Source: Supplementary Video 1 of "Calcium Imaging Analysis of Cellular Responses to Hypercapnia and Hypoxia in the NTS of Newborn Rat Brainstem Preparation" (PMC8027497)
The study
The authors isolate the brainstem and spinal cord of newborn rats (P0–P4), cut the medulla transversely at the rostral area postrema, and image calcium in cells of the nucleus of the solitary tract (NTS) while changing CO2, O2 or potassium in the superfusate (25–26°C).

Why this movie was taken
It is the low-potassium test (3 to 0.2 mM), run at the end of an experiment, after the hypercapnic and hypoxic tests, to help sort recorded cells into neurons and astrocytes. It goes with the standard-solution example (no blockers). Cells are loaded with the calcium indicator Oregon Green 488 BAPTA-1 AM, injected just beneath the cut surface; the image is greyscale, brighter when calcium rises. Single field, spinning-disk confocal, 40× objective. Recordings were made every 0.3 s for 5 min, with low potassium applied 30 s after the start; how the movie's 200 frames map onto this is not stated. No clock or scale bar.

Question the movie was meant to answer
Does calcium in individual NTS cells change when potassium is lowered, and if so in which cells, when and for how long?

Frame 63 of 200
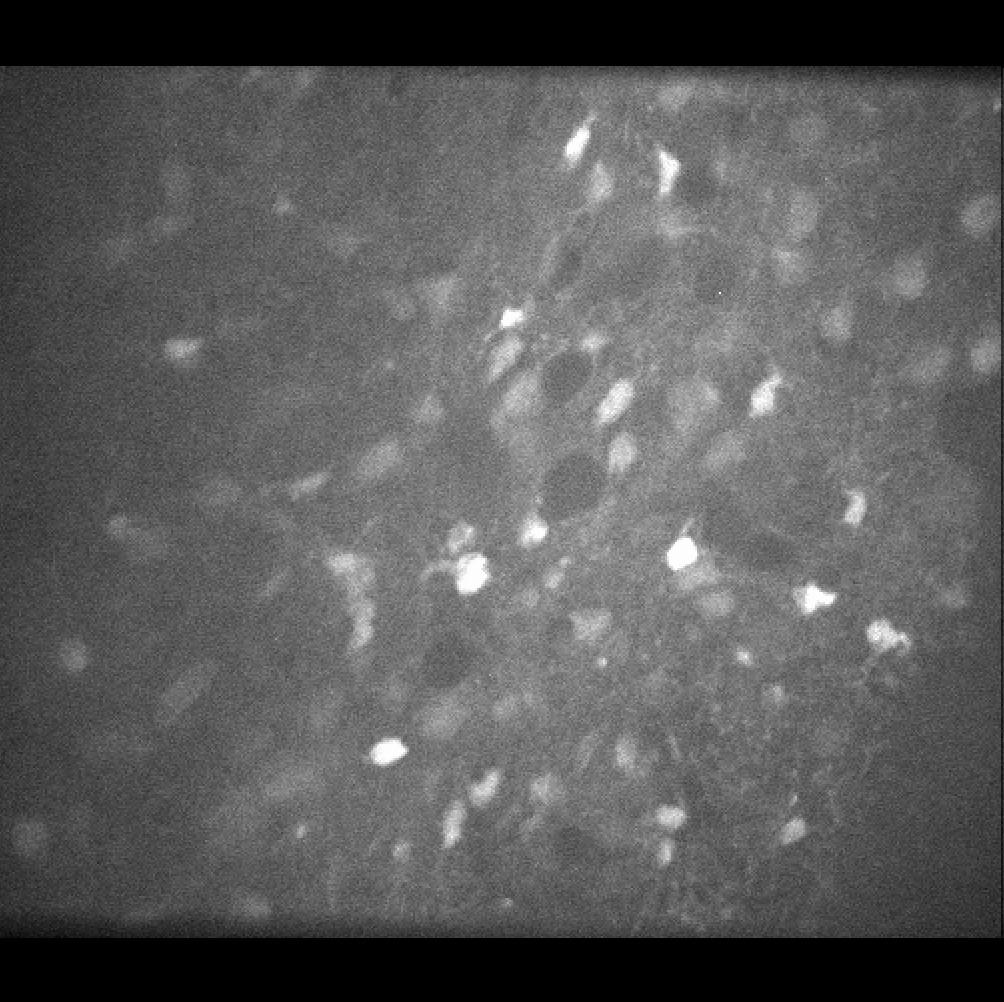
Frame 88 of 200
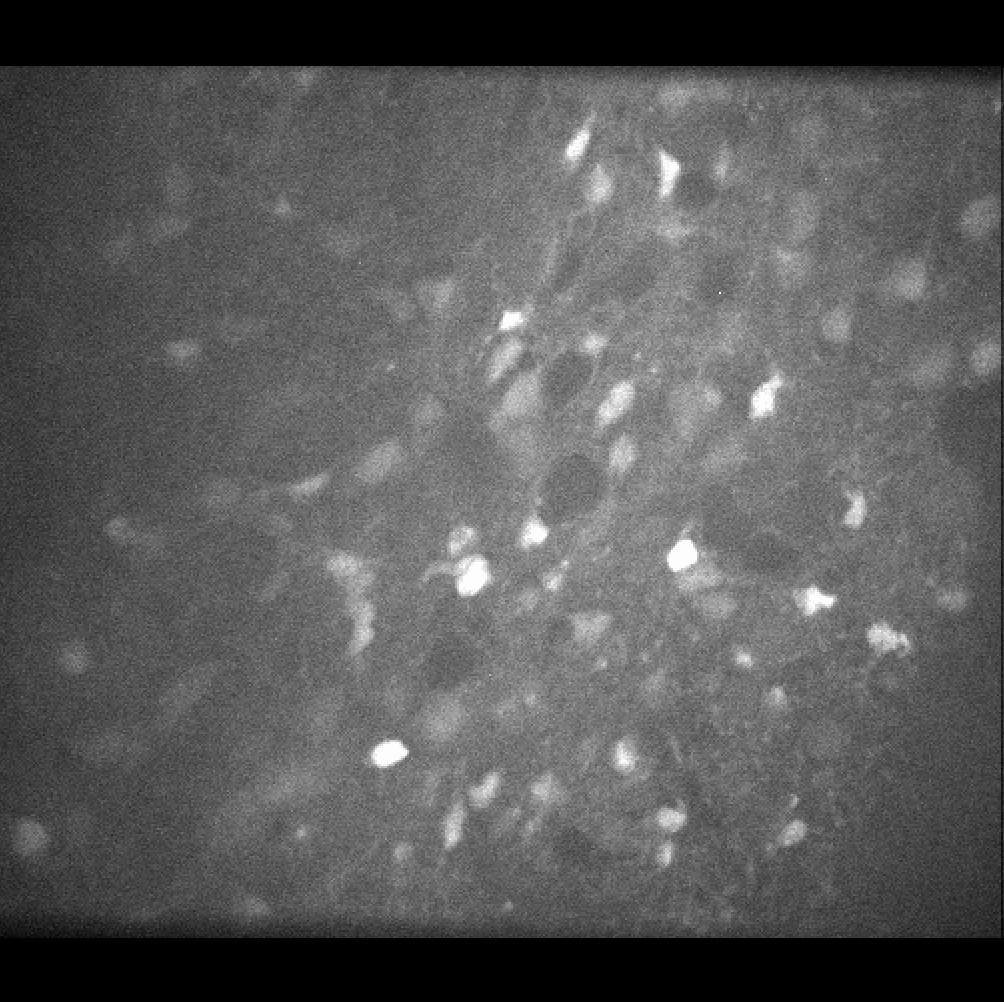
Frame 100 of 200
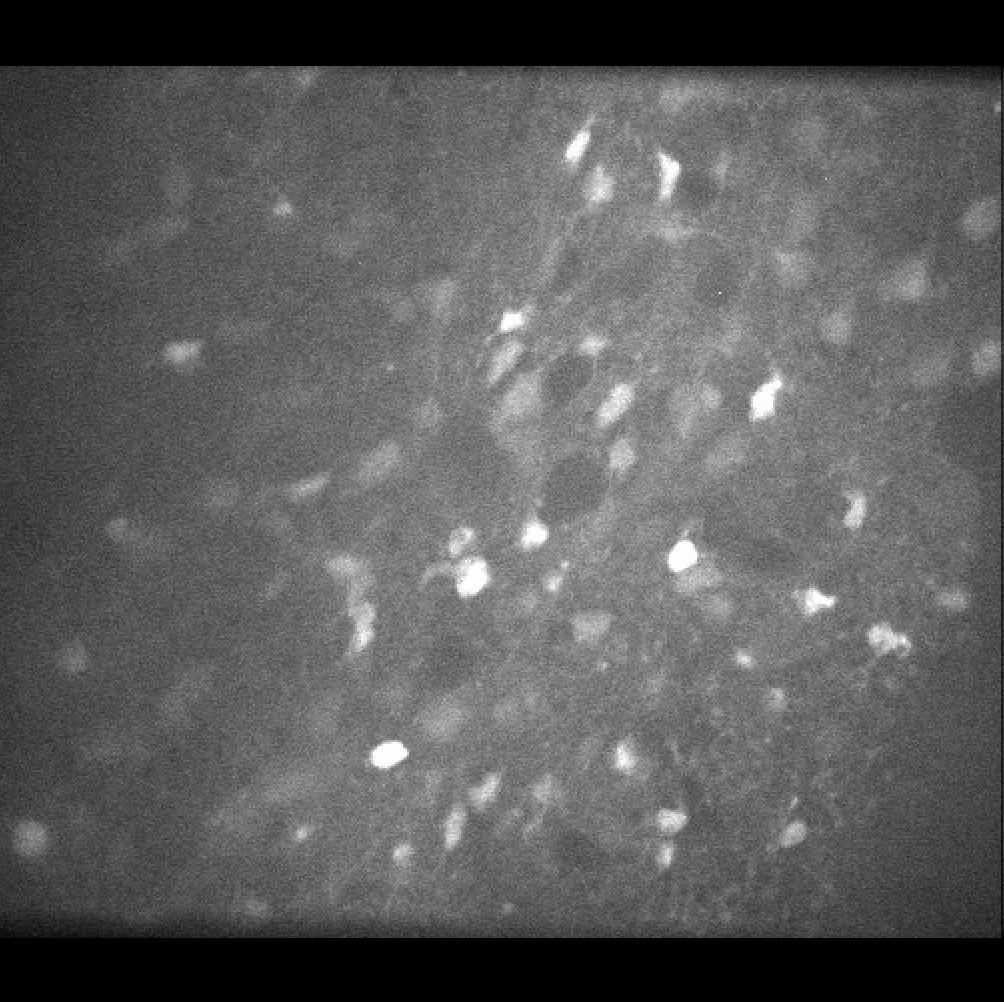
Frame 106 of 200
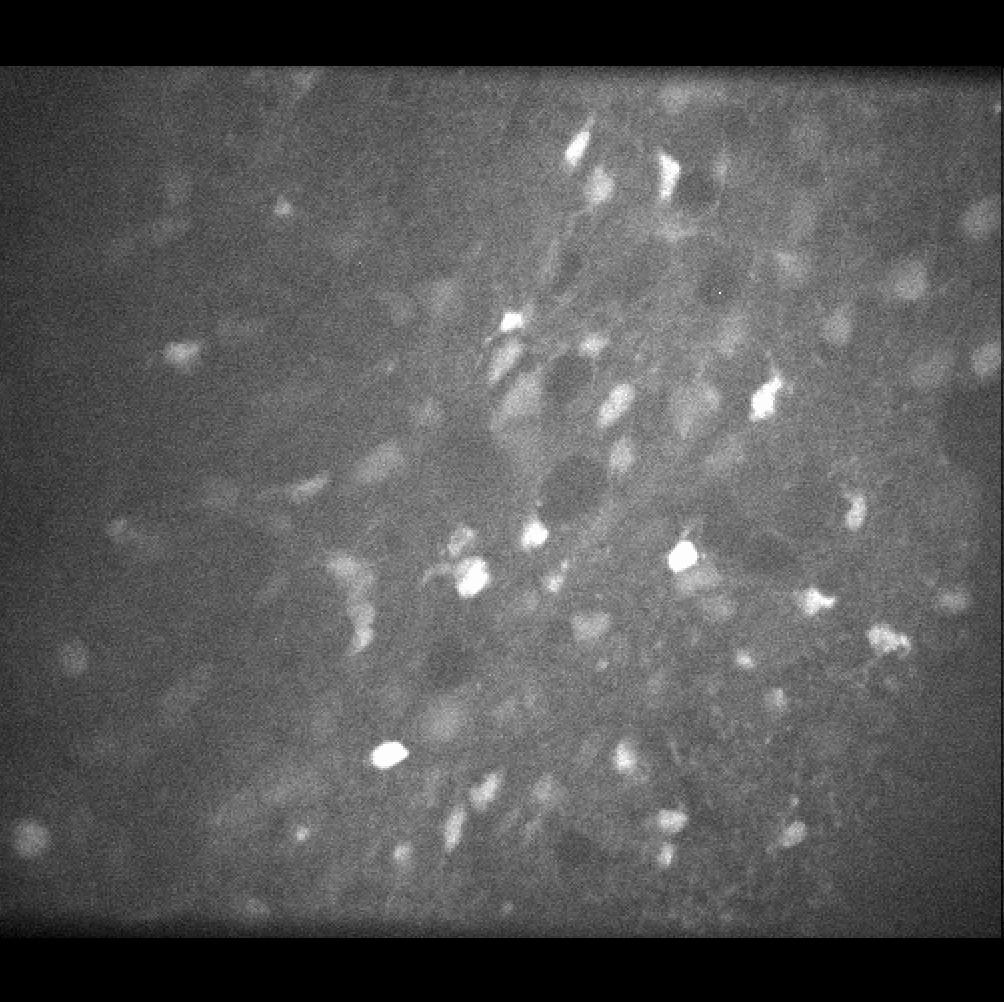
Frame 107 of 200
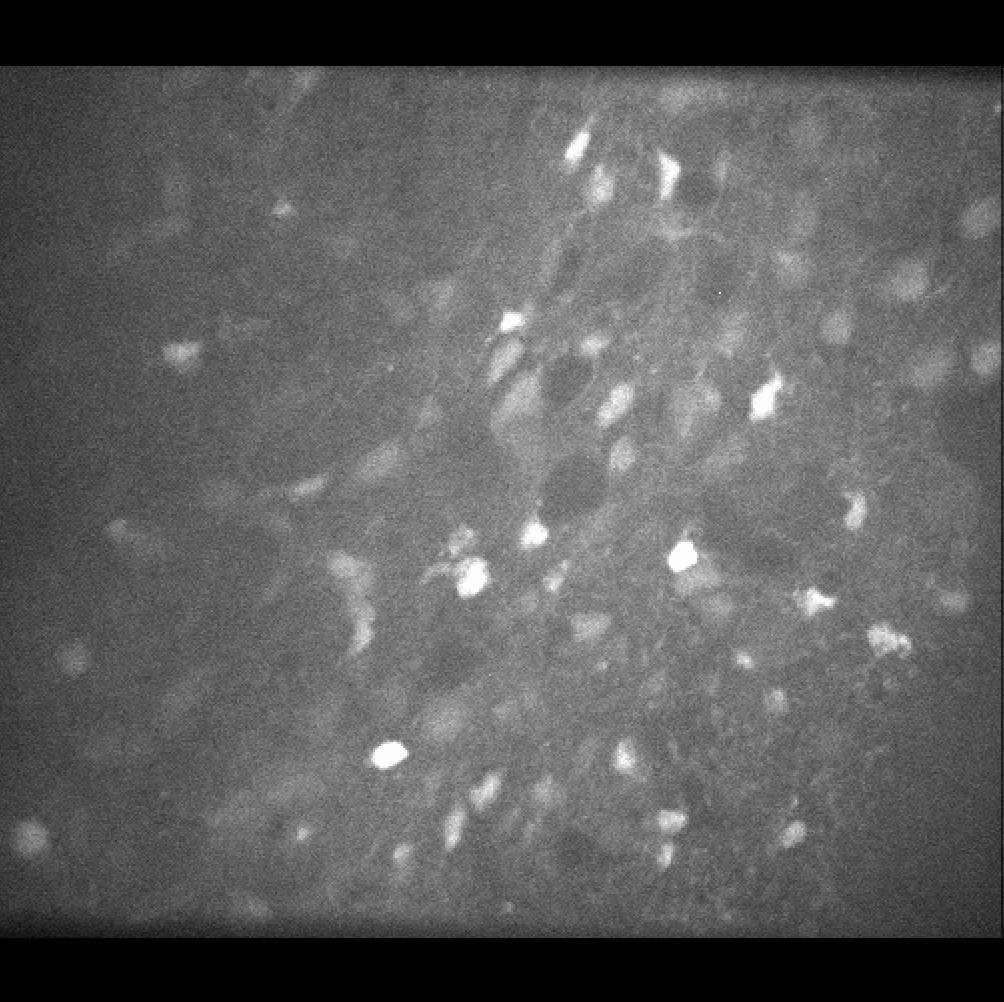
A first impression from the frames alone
One soma raises calcium as a staircase: a partial step near frame 68, a held plateau, then a second step near frames 106-116. Seen: the soma takes a first partial rise near frame 68, holds it, steps up strongly by frames 111-116 and stays high to frame 200, while the elongated cells next to it hold their level. Known: lowering potassium hyperpolarises astrocytes and can bring calcium in. Inference: one steady entry current would give a graded rise and plateau, so a delayed second step suggests a threshold, such as store release on top of entry, sodium-calcium exchange reversing once sodium has accumulated, or a switch between two stable membrane potentials. Low potassium makes inward-rectifier cells prone to such switching, but I know of no evidence for it in NTS glia.

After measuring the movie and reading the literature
Calcium in one cell climbs in two rises
When potassium is lowered, one cell in the newborn rat brainstem slowly brightens to a middle level and about a minute later jumps quickly to a higher, lasting level; one other cell of 97 outlined, already plotted by the authors, does this clearly, at a different time.

What is against the finding comes first. The tissue slides during the first rise, and the soma's brightness follows that slide closely (correlation -0.92). Store depletion, exchanger block, barium, voltage and depth stacks do not exist here, so no mechanism was tested.

With that said, the pixels show two rises. After registration and surround subtraction, the soma goes from 42 grey levels slowly to 71 by frames 69-76, sags to 63, returns to 71, then jumps within about four frames near frame 109 to above 100 and stays there. Two steps fit better than one smooth rise or than drift plus one step (BIC 274, 421 and 318). The middle level is therefore not flat, and the neighbouring elongated cell dips and does not hold. The top is partly clipped.

The second step is secure. On the difference map this soma stands nearly alone. The first is probably calcium: the soma keeps its width, its picture scales by half again, and its sag runs against a one-way slide. A contribution from a depth change remains open.

How common is it? Of 97 outlined objects, 24 rose once and 14 rose repeatedly with a return. An automatic rule called 10 staircases, but it also flagged a control cell and small steps, so I do not use it as a rate. By eye, with large steps and a held level, two are clear: this soma and the authors' cell 11, whose fast step comes at frame 143. Cell 9 is weak, and drift nearly explains its first step. Different second-step times in the two clear cells speak against a second change in solution; the protocol shows only one.

Cell 11's staircase is plotted in Figure 2C; our soma is visible in Figure 2B but unnumbered. The text says only that patterns were complex and were counted regardless of shape. Traces in the movie match the figure by eye at about 1.5 s per frame.

The inference from "second rise" to "threshold" is not established. Cell 12 makes a fast jump with no plateau before it. Store release on top of entry is the ordinary guess; exchanger reversal, input from unseen neighbours, a voltage switch and a spontaneous event stay open. The nearest other paper opened, on norepinephrine in olfactory bulb astrocytes, has two phases in the opposite order. The key low-potassium papers were not reachable. What remains new is one further, unplotted cell and its timing: a real but modest result.

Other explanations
1. Movement or focus makes step 1: about 20% as main cause, raised after a check. For: drift correlation -0.92 and a partial fit by drift plus one step. Against: two-step BIC better by 43, unchanged width and shape, the sag, and no rise in nearby cell 13. For step 2: under 2%.
2. One smooth rise: rejected (BIC 421 v 274).
3. Two overlapped cells: about 7%. Against: upper and lower halves step together.
Mechanisms, given two calcium events, all untested here: store release on top of entry about 45%; input from unseen neighbours (no blockers in this run) about 20%; exchanger reversal about 15%; voltage switch about 10%; spontaneous event unrelated to low potassium about 10%, as the baseline is only about 30 s.

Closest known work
Nearest: PMC8027497, the source (opened). Same: cell 11, and weakly cell 9, show this staircase in the same recording. Differs: this soma is not plotted and the pattern is not remarked on. What is left as new is one more, unplotted cell and the measured kinetics.
PMC8021869 (opened, passages): olfactory bulb astrocytes, fast store-release peak then store-operated plateau under norepinephrine. Same: two phases, lasting level. Differs: order and stimulus.
PMC12858143 (opened, passages): NTS astrocytes, varied calcium responses to glutamate; no low potassium seen.
PMC3198395 (opened, passages): preBotC astrocytes; only the Hartel 2007 citation matched.
PMC13441080 (opened; only a reference matched my glia terms): inward-rectifier bistability in a model neuron.
PMC4608135, PMC4303742: search openings only.
Dallwig 2000/2002 and Hartel 2007: not reached; they may show such traces.

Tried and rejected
One smooth rise. Drift plus one step: worse than two steps for the soma and cell 11, nearly equal for cell 9. Focus proxies: width, centroid, shape scaling, local sharpness. Two halves. Random patches. Single-frame lamp flicker of about 4 units at frames 107 and 116: largely removed by the surround, though it leaves a dip at 107. Repeated frames: none. Frames 1-10 brighten everywhere and were left out of baselines. Automatic staircase count: too loose to use as a prevalence. Ten searches: no low-potassium staircase found (30-32 cover nine of these results; the tenth was not used).

